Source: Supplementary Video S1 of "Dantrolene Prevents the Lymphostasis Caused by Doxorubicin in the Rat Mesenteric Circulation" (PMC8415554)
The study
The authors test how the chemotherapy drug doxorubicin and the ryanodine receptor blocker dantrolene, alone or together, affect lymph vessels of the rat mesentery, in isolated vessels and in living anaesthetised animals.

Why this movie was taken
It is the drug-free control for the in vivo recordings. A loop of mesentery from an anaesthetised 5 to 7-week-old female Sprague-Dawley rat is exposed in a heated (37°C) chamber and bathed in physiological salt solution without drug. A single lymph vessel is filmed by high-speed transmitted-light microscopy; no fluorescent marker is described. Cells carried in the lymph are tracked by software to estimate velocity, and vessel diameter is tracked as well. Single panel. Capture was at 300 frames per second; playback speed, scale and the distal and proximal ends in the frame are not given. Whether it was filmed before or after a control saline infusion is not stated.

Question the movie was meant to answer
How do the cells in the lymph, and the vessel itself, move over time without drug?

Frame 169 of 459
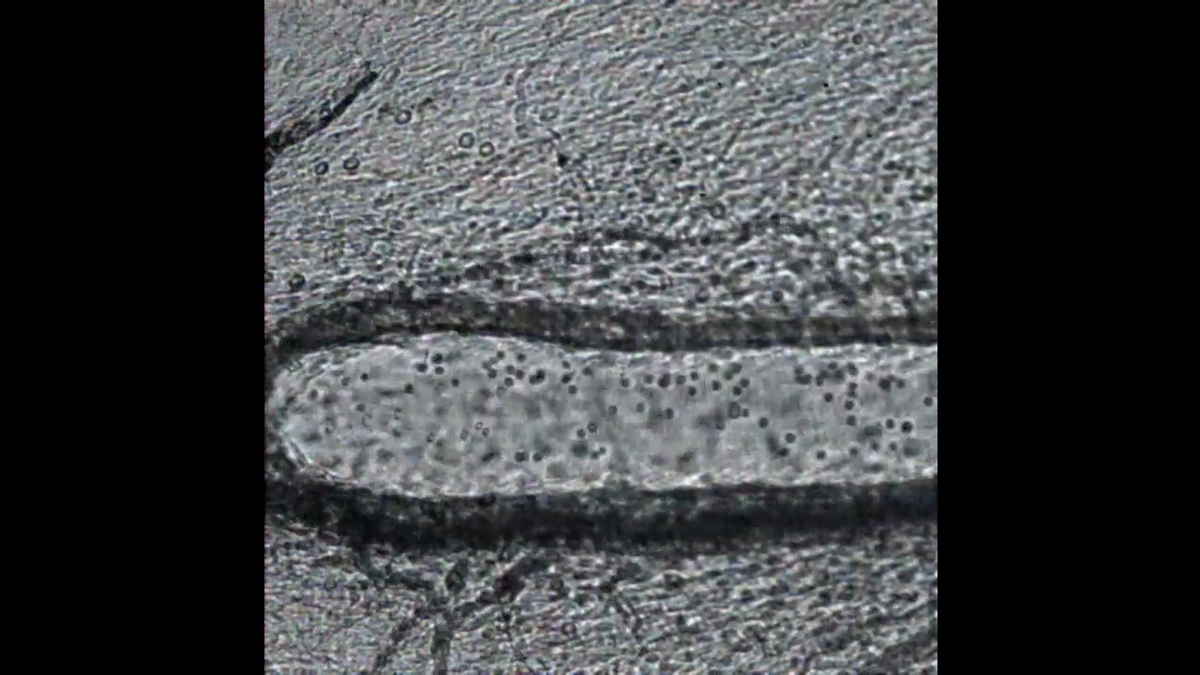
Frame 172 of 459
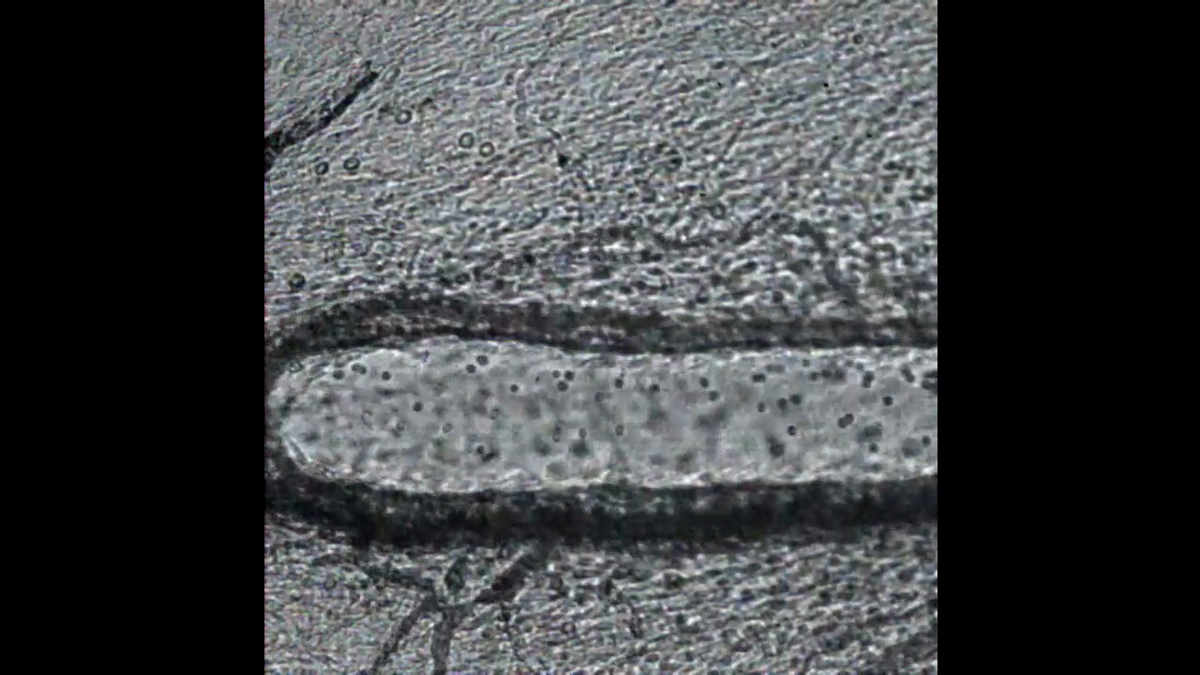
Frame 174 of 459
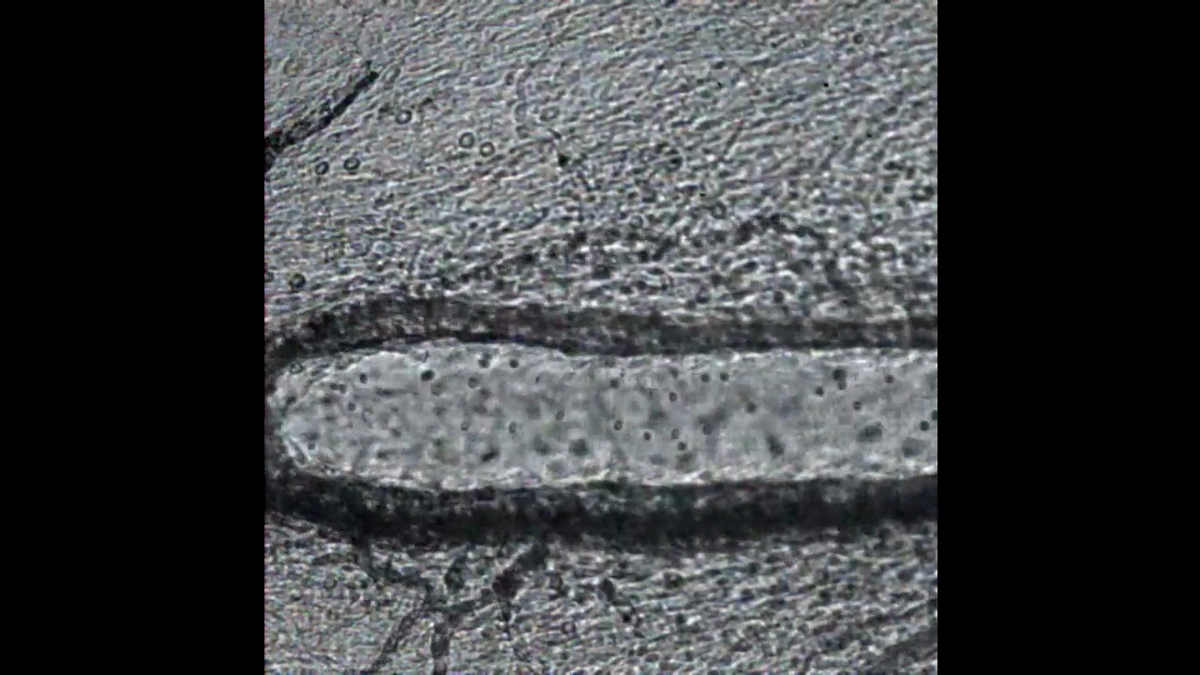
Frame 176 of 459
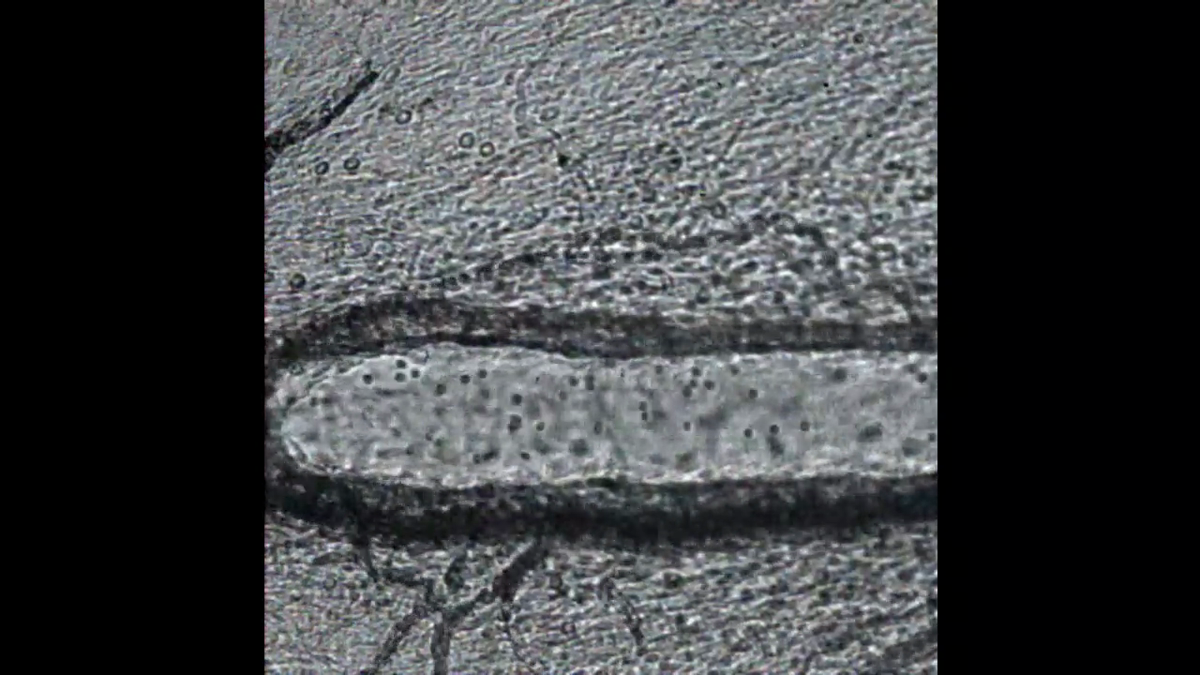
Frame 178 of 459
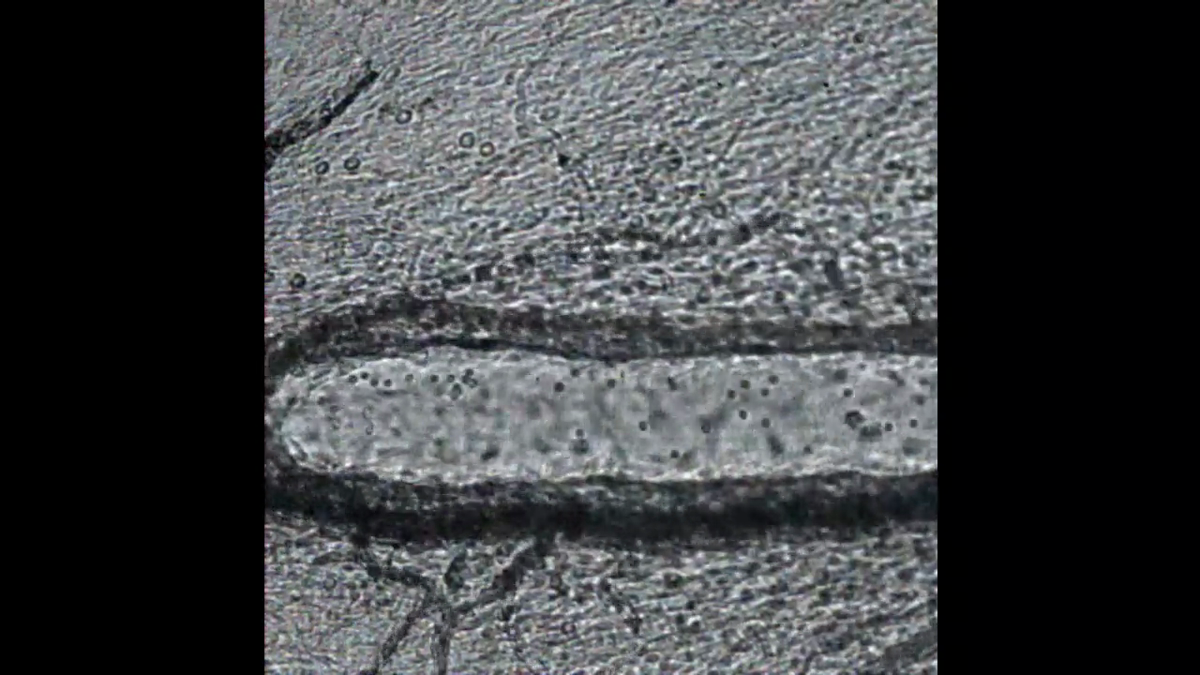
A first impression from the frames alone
Contraction starts almost together, but relaxation starts mid-segment and spreads toward the rounded end. Seen: both walls draw in along the whole view within a few frames of 167. Mid-segment re-widens by 197-202, while the part near the rounded end is still 25-35% narrower at 207 and about a fifth narrower at 232. The inward step of the upper wall shifts toward the rounded end between. That region also narrows most (30-40% against 17-27%). Inference: muscle near the rounded end may be stronger, clear its calcium more slowly or carry more tone. Alternatively, returning lymph may prop open the wall nearest the open end first. Ordered relaxation matters because a single diameter trace would give different beat durations at different sites, which could be mistaken for a drug effect in a study of calcium release.

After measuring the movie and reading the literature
Lymph vessel relaxes from its middle outwards
In one living rat lymph vessel, three of three filmed beats squeezed almost all at once but let go first in a weakly squeezing middle stretch, then towards both ends; why is not tested.

First, what could not be tested: the cause. Deciding between muscle and refill needs clamped pressure, calcium imaging and more vessels. None is in these files.

What is seen is an order. In the single beat of the control movie, contraction starts within about 3 frames along the view. The minimum comes at frame 189-190 in the middle, 193 at the right and 196 near the rounded end; recovery begins at 196, 203 and 207. Both walls show it, and resting noise is about 0.1%. The first reader missed that relaxation spreads both ways, so the open right end is also late.

Video2, apparently the same vessel after doxorubicin, repeats this early order in 2 of 2 beats, with the same narrowing profile. That makes 3 of 3 beats, in one vessel. Video3 and Video4 show no clear contraction.

Several measurements limit the claim. The middle also begins contracting slightly first. Recovery spreads 3.6-5.5 times more slowly than onset in the control, but the minimum only 1.4-2.5 times. In Video2 the late part of recovery loses the order, and in its second beat half-relaxation is latest in the middle. The cell speed expected from wall movement matches the tracked speed at frames 198-200 and departs from it at others.

On cause, the refill idea predicts that the open end relaxes first. It does not, in 3 of 3 beats. In the control, lymph slides back from the right; in the first beat of Video2 it enters from the rounded end. The middle leads in both. This is one beat each way, read partly by eye, with the drug as a confounder and the very start of widening unread. It speaks against refill direction as the cause but does not exclude local pressure.

A fixed regional difference in the wall fits best, because stretches that narrow most start to recover last in all three beats. Weakness alone is probably not enough: at equal left diameter, the middle is wider when relaxing than when contracting. The first reader's stronger muscle, slower calcium clearance and higher tone cannot be told apart.

Figure 3 of the source paper plots velocity and flow only, and its supplement has nothing on this. The nearest opened paper maps diameter along isolated vessels and analyses the contraction edge. What remains new is small: one in vivo example of ordered relaxation, and a caution that relaxation time at one site is not the vessel's.

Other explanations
1. Returning lymph props open the wall nearest the open end first. Against: the right (open) end recovers after the middle in 3 of 3 beats, and in 1 of 1 beat with readable forward refill the early order is the same. Not excluded: local pressure was not measured or clamped, and refill supplies the volume. About 0.12 as cause of the order.

2. Repolarisation or calcium wave from a mid-segment site. For: onset is also slightly earlier in the middle (S1 both sides; Video2 left side). Against: recovery spreads more slowly than onset, and amplitude differs along the vessel. Untested without calcium imaging. About 0.15.

3. Nitric oxide released by flow. Bulb and valve regions are reported as major producers (title of Bohlen 2011 only, seen as a reference), which would predict the bulge first; the opposite is seen. Not measured. About 0.05.

4. Optical or tracking artefact (focus, shift, elliptical section). Against: both walls agree, resting noise is low, two recordings agree, and cell flow matches volume gain at f198-200. That flow check fails at other frames, so a shape change out of the plane is not fully excluded. About 0.08.

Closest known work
Nearest opened: PMC12148206 (keyword passages). Same: diameter at every point along a lymph vessel over time. Differs: isolated vessels, imposed pressure and flow, analyses the leading contraction edge; passages read give no relaxation order. It also cites activation waves at about 10 mm/s. What is left as new: in one vessel in the living animal, start of relaxation is ordered from a weakly contracting middle stretch outwards.

PMC5454878 (opened): review; in rat mesenteric vessels, zones with little muscle lie just upstream of and at valves. Same: regional muscle differences. Differs: anatomy; no valve is evident at our middle stretch.

PMC10692214 (opened): model with activation varying along lymphangions; wild type contracts almost simultaneously. No in vivo relaxation front.

PMC6650476 (opened): model of nitric oxide, calcium and valves. PMC8357335 (opened): particle flow mapping in isolated rat vessels; no site-ordered relaxation in passages read.

Not readable: PMC3213976 and PMC6127464. Gasheva 2006 known only through citations.

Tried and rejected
- First edge tracker jumped between edges at several columns; replaced by a windowed tracker.
- Late recovery in Video2 does not follow the middle-first order. The claim is narrowed to the minimum and start of recovery.
- Velocities during fast ejection were unusable (correlation about 0.2). Many zero velocities in Video2 come from static spots and some repeated frames (21 near-duplicates), so direction there rests on the x-t plot and frames by eye. Direction in Video2 beat 2 could not be read.
- Tests needed but not possible: relaxation at clamped pressure, calcium imaging, muscle staining, a second contracting vessel, drug-free beats with forward refill.
- No scale or playback rate: all values are frames and pixels.

